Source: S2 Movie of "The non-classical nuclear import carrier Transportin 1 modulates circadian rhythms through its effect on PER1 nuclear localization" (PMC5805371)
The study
The authors knock down components of the nucleo-cytoplasmic transport machinery in human U-2 OS osteosarcoma cells and test what this does to circadian rhythms and to where clock proteins sit in the cell. One gene they follow up is Tnpo1, which encodes Transportin 1, a non-classical nuclear import carrier.

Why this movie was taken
It is the Tnpo1 knockdown example of a fluorescence recovery after photobleaching (FRAP) experiment; a separate movie shows the control. Live U-2 OS cells express the clock protein PER1 fused to the fluorescent protein Venus (shown in green) and carry an shRNA against Tnpo1; which shRNA is not stated. Nuclear fluorescence of individual cells is bleached, then confocal images are taken every 2.5 min at 37°C with a 60x objective. Single panel. The first frame is labelled "prebleach" and the last "t = 58 min". No scale bar in the frames.

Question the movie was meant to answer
After bleaching, does PER1-Venus fluorescence return to the nucleus in Tnpo1 knockdown cells, and if so how fast and how far?

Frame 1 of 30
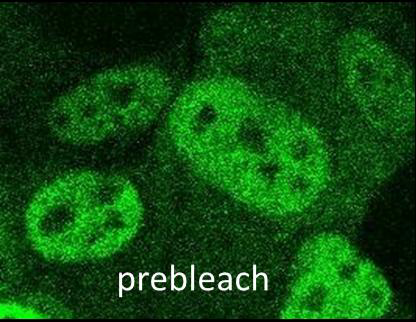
PER1 is a repressor of the circadian clock: it is made in the cytoplasm, enters the nucleus through nuclear pores, often in complex with CRY and PER2, and there inhibits CLOCK–BMAL1, which drives its own gene. When it enters and how long it stays help set the timing of the loop. PER1-Venus is too large to diffuse freely through the pores, so it depends on carriers; its relative PER2 moves between compartments in both directions in other work (PMC4963210). These U-2 OS cells carry an shRNA against Transportin 1, a carrier that binds cargo directly without importin-α (PMC7930572).

Before bleaching, the knockdown cells still hold most of their PER1-Venus in the nucleus, at about three times the level of the nearby cytoplasm in the large nucleus and four to five times in the rounder one. Reduced Transportin 1 has therefore not abolished nuclear accumulation, though residual carrier, other import routes or slow export could each sustain it. PER1-Venus fills the nucleoplasm but is sparse in several dark islands, almost certainly nucleoli. Nuclear levels differ between neighbours, and the upper-right nucleus is only about 1.6 times its cytoplasm, probably reflecting differences in expression or transport, or focal plane.

This distribution cannot reveal import rate. Bleaching nuclear Venus will make returning signal report mainly entry from the unbleached cytoplasmic pool, with some contribution from newly made, maturing protein.

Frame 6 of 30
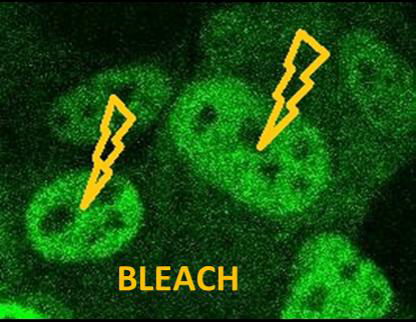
The knockdown cells report nothing new about PER1 transport here, because the prebleach view is a single image held on screen, now marked with the targets. The large central nucleus and the rounder one beside it are shown with their full nucleoplasmic pool, but the movie contains no run of prebleach images, so it cannot tell us whether that pool was steady beforehand.

The choice of targets sets up the test. Both nuclei start well above their cytoplasm, so a loss and any return should be easy to read. Bleaching destroys Venus fluorescence but should leave PER1 itself in place, so the knockdown cell's clock protein balance should be largely undisturbed while its nuclear pool goes dark. Untargeted neighbours, including the bright nucleus at lower right, can report imaging bleaching, focus changes or drift in expression. The cytoplasmic pool is faint, so it may limit how far recovery can go, even if import is brisk.

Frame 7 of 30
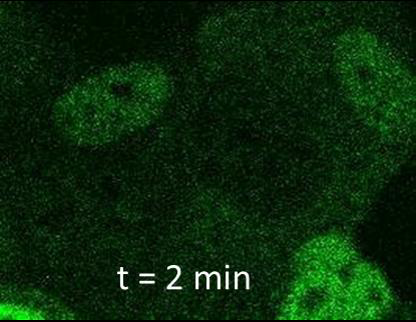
The bleach has erased about nine tenths of the nuclear PER1-Venus signal in the two targeted cells, leaving PER1 probably still there but dark. By 2 min the large nucleus is darker than its cytoplasm, at about half its level, and the rounder one is hard to pick out, so the strong nuclear gradient has not been rebuilt. The targeted loss is far deeper than any general change, but the change around it is not trivial: the untargeted nuclei keep their shape and gaps yet lose about a quarter to two fifths of their brightness, and the cytoplasm of the bleached cells falls by about half. Stray bleaching, a focus shift or Venus molecules pushed into a temporary dark state could each do this. The upper-right nucleus is dimmer too, but stands out better because its cytoplasm fell more, which favours focal plane over weak import as the reason it looked faint earlier.

The faint signal left in each nucleus is already weaker at the sites of the old nucleoli, so some bright PER1 lies in the nucleoplasm. It could be protein that escaped the bleach or an early arrival, and one time point cannot separate these. The cytoplasmic pool that must feed recovery has been roughly halved, so a full return to the prebleach level is no longer possible from redistribution alone, whatever Transportin 1 does.

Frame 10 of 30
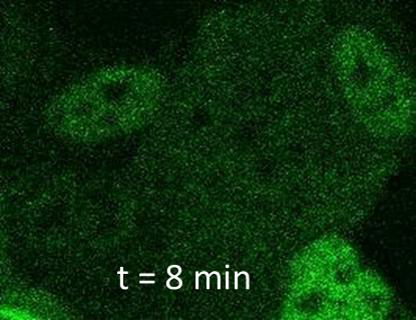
Between 3 and 8 min, the knockdown cell quickly lets bright PER1-Venus back into the large bleached nucleus. Its nucleoplasm rises from about 9% of the prebleach signal at 2 min to 22% at 8 min, moving from half the level of the cytoplasm to level with it, while dark nucleoli reappear in their original places. The untargeted nuclei brighten little over the same minutes, so a general gain explains only a small part. The cytoplasm also brightens somewhat, which suggests that focus is settling, bright protein is spreading back into bleached cytoplasm, or some Venus is leaving a reversible dark state, a known hazard in photobleaching experiments (PMC4169462). The rounder nucleus rises less, from about 12% to 17%, with a faint nucleoplasm around its main gap by 8 min.

This early pace argues against a severe block to entry in these cells. If dark PER1 still occupies the nuclei, full recovery will nevertheless require dark molecules to leave or be degraded, so the speed of the first entry and the final extent of recovery report different things: the first mainly import and supply, the second also retention and the size of the bright pool. Only the control can show whether either is altered by Transportin 1 loss.

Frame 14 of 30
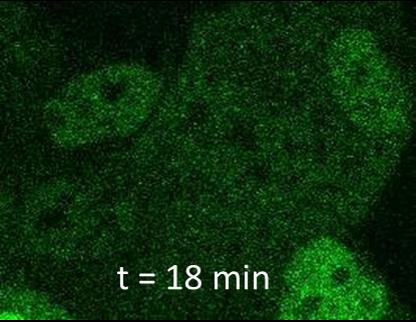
By 18 min the knockdown cells have rebuilt a weak nuclear gradient of bright PER1-Venus, and the rate of return is already slowing. The large bleached nucleus passes its cytoplasm by about 10.5 min and stands about 1.2 times above it by 18 min, against about 3 before bleaching. Its dark nucleoli recur in the original places, so their shifting clarity reflects focus, but the nucleoplasm around them keeps filling. The rounder nucleus shows a ring of nucleoplasm around its main nucleolus from about 10.5–13 min, blurs at 15.5 min and is clear again at 18 min. The untargeted nuclei brighten no further and drift slightly down, so the rise is specific to the bleached nuclei.

A small cytoplasmic pool limits how bright the nucleus can become, but cannot by itself keep the nuclear-to-cytoplasmic ratio low. Carriers should treat bright and dark PER1 alike, so full exchange would restore the original ratio while draining the cytoplasm, and no clear draining is visible. A fast early rise that slows while the ratio is still low fits a readily exchanging pool alongside a larger share of dark PER1 that stays put, though background light could also flatten the ratio.

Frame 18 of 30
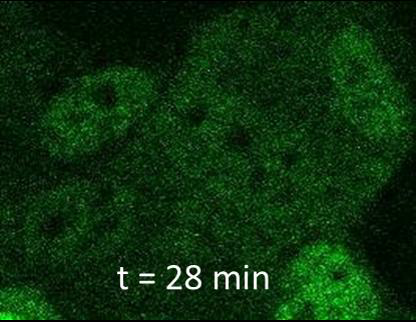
By 28 min the knockdown cells have most of the return they will show so far, and further entry is now slow. The large nucleus holds about a third of its prebleach signal, at about 1.3 times its cytoplasm, and the rounder one about a quarter; both have gained only a few per cent since 18 min. The rounder nucleus keeps its ring of nucleoplasm throughout, with a softer outline at 23 min that is probably focus. In the large nucleus the gaps recur where nucleoli lay before bleaching, so the nucleoplasm around them holds bright PER1.

The untargeted nuclei do not brighten, so a general rise in signal cannot explain the change. With most of the rise gathered in the first 15–20 min and no clear cytoplasmic draining, part of the PER1 pool exchanges within minutes while the rest of the nuclear deficit persists. In other work, PER2-Venus in brain clock neurons also returned little after whole-nucleus bleaching, with over three quarters behaving as immobile unless CRY was missing (PMC8795536), so binding to CRY complexes could hold dark PER1 here too; that is a guess for these cells. Newly made PER1-Venus can also contribute, so even this return is an upper limit on re-entry of the original cytoplasmic pool.

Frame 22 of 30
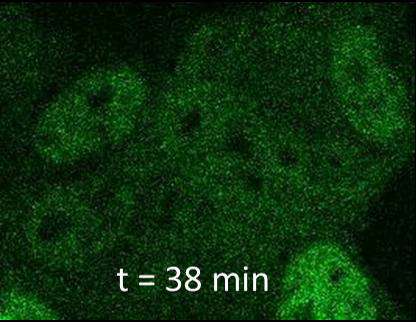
The knockdown cells have nearly stopped gaining bright nuclear PER1: between 28 and 38 min the large nucleus stays at about a third of its prebleach signal and the rounder one at about a quarter. The large nucleus remains 1.3 to 1.4 times its cytoplasm, with four or five gaps at 38 min, probably nucleoli. The rounder one keeps its nucleoplasmic ring, which softens at 33 min and sharpens again, as focus would do. The untargeted nuclei remain above their cytoplasm without steadily brightening.

A flattening this far below the prebleach level points to limited supply and long nuclear retention more than to entry that is merely slow, because slow entry alone would keep the curve climbing. The bleach roughly halved the cytoplasmic signal, and dark PER1 that stays bound in the nucleus would keep its share of the pool out of exchange. Dark PER1 need not stop bright PER1 from entering, but the bright molecules that do enter can also leave, so the mobile pool may come to balance while the bound pool remains dark. How a knockdown cell can hold so much nuclear PER1 would then depend on retention as well as import.

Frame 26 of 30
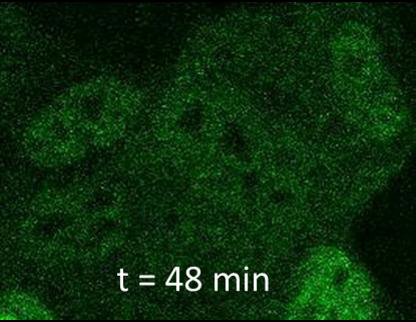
The knockdown cells hold a weak but lasting nuclear gradient of bright PER1, with no clear new net entry by 48 min. The large nucleus stays 1.3 to 1.4 times its cytoplasm, at about a third of its prebleach signal, and keeps its main gaps. The rounder nucleus remains near a quarter of its prebleach signal; its nucleoplasm stands out around two gaps at 43 min and, after fading at 45.5 min, around three, probably nucleoli. More gaps need not mean more import, since a shift in focal plane can bring other nucleoli into view.

The untargeted nuclei matter here. All of them dim at 45.5 min and come partly back at 48 min, and the bleached nuclei dip with them, so this is focus rather than PER1 leaving nuclei. Across the recovery period the untargeted nuclei have also lost brightness slowly, probably from imaging bleaching or focus, so raw brightness somewhat understates the return: measured against them, the bleached nuclei still creep upward by a few per cent every ten minutes. Fading cannot account for the main deficit, because the large nucleus's ratio to its own cytoplasm remains less than half its prebleach value.

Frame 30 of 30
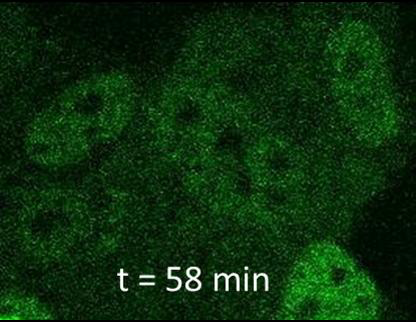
By 58 min the knockdown cells have kept the weak nuclear gradient of bright PER1-Venus but not rebuilt the original store. The large bleached nucleus stands about 1.4 times above its cytoplasm, against about 3 before bleaching, with PER1 filling the nucleoplasm around several gaps, probably nucleoli; it holds about a third of its prebleach signal. The rounder nucleus again shows a ring around its main gap and holds about a quarter. Measured against the fading neighbours these shares rise to roughly 60% and 45%, but that correction is uncertain because the neighbours lost much of their brightness across the bleach itself.

This is not a late burst of import. Contrast softens at 53 min and is sharper at 58 min in untargeted nuclei too, so better focus reveals protein that entered earlier. Cytoplasm away from the nuclei has dimmed since the early recovery only about as much as the untargeted nuclei, so no separate draining can be read from it.

Recovery is therefore quick at first and then incomplete: most of the return came in the first 20 min, with half of it in roughly 6 to 9 min, and the raw signal has been nearly flat since about 28 min. That shape fits a limited bright pool and retained dark PER1 at least as well as weak import, and new synthesis may contribute to the slow remainder.

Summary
PER1 is made in the cytoplasm and enters the nucleus through pores with the help of carriers. There it represses CLOCK–BMAL1, so the balance of import, export and degradation sets its nuclear level. Before bleaching, these Tnpo1-knockdown cells still concentrated PER1-Venus in the nucleoplasm, leaving dark gaps that are almost certainly nucleoli. Bleaching cut the signal of the large central nucleus and the rounder one to about a tenth; the cytoplasm fell by about half, and untargeted nuclei lost a quarter to two fifths while keeping their form. The large nucleus then rose quickly, from half the level of its cytoplasm at 2 min to match it at 8 min and exceed it by 10.5 min. The rounder one showed a nucleoplasmic ring from about 10–13 min. Both flattened by about 28 min. At 58 min they held about a third and a quarter of their prebleach signal, and the large nucleus was 1.4 times its cytoplasm, against 3 before. Brief losses of contrast, above all at 45.5 min, affected all nuclei and were focus.

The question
Yes: PER1-Venus returns to the nucleus in these knockdown cells, quickly at first but incompletely. Half of the return takes roughly 6 min in the large nucleus and 9 min in the rounder one, and the raw signal is nearly flat from about 28 min at about a third and a quarter of prebleach. Frames 1 and 7 show the nuclear pool and its loss; frames 7 to 14 show most of the return; frames 18 to 30 show the levelling. Corrected for fading neighbours, recovery would be about 60% and 45%, with a slow continued creep, but the neighbours' own drop across the bleach makes that correction uncertain. Settling focus or reversible Venus dark states could add to the early rise (PMC4169462). In the control movie, one bleached nucleus went from about 20% to about 73% of prebleach, with a half-time near 11 min. The knockdown nuclei thus reach a lower level but show no slower approach to it, so the movie does not by itself show slow import. With two knockdown nuclei, one control nucleus and different bleach depths, it cannot settle whether Transportin 1 loss causes the lower level.

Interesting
1. Knockdown nuclei exchange some PER1 within minutes yet recover only in part. Retained dark PER1 and a bright pool reduced by the bleach could explain this without a strong import defect; PER2 also recovers little after whole-nucleus bleaching in other work, and CRY increases its immobile share (PMC8795536). Confidence is moderate for the shape, low for the cause. Photoconverting nuclear PER1 would measure export and retention; cycloheximide would test synthesis, with care because it also removes short-lived proteins.

2. Other carriers may take over when Transportin 1 is reduced, since PER1 is reported to use several karyopherins (PMC7930572); residual Transportin 1 is the alternative. Confidence is low. Measuring knockdown in single cells, blocking importin-α/β as well, and fitting many knockdown and control nuclei with matched bleaching would test this.

3. PER1-Venus is sparse in the nucleolar gaps before bleaching, and the same gaps reappear within minutes as signal returns. Returning PER1 may spread through nucleoplasm but not enter nucleoli readily, or find few partners there. Confidence is moderately high for exclusion, low for cause. A nucleolar marker and a free-Venus control would help.

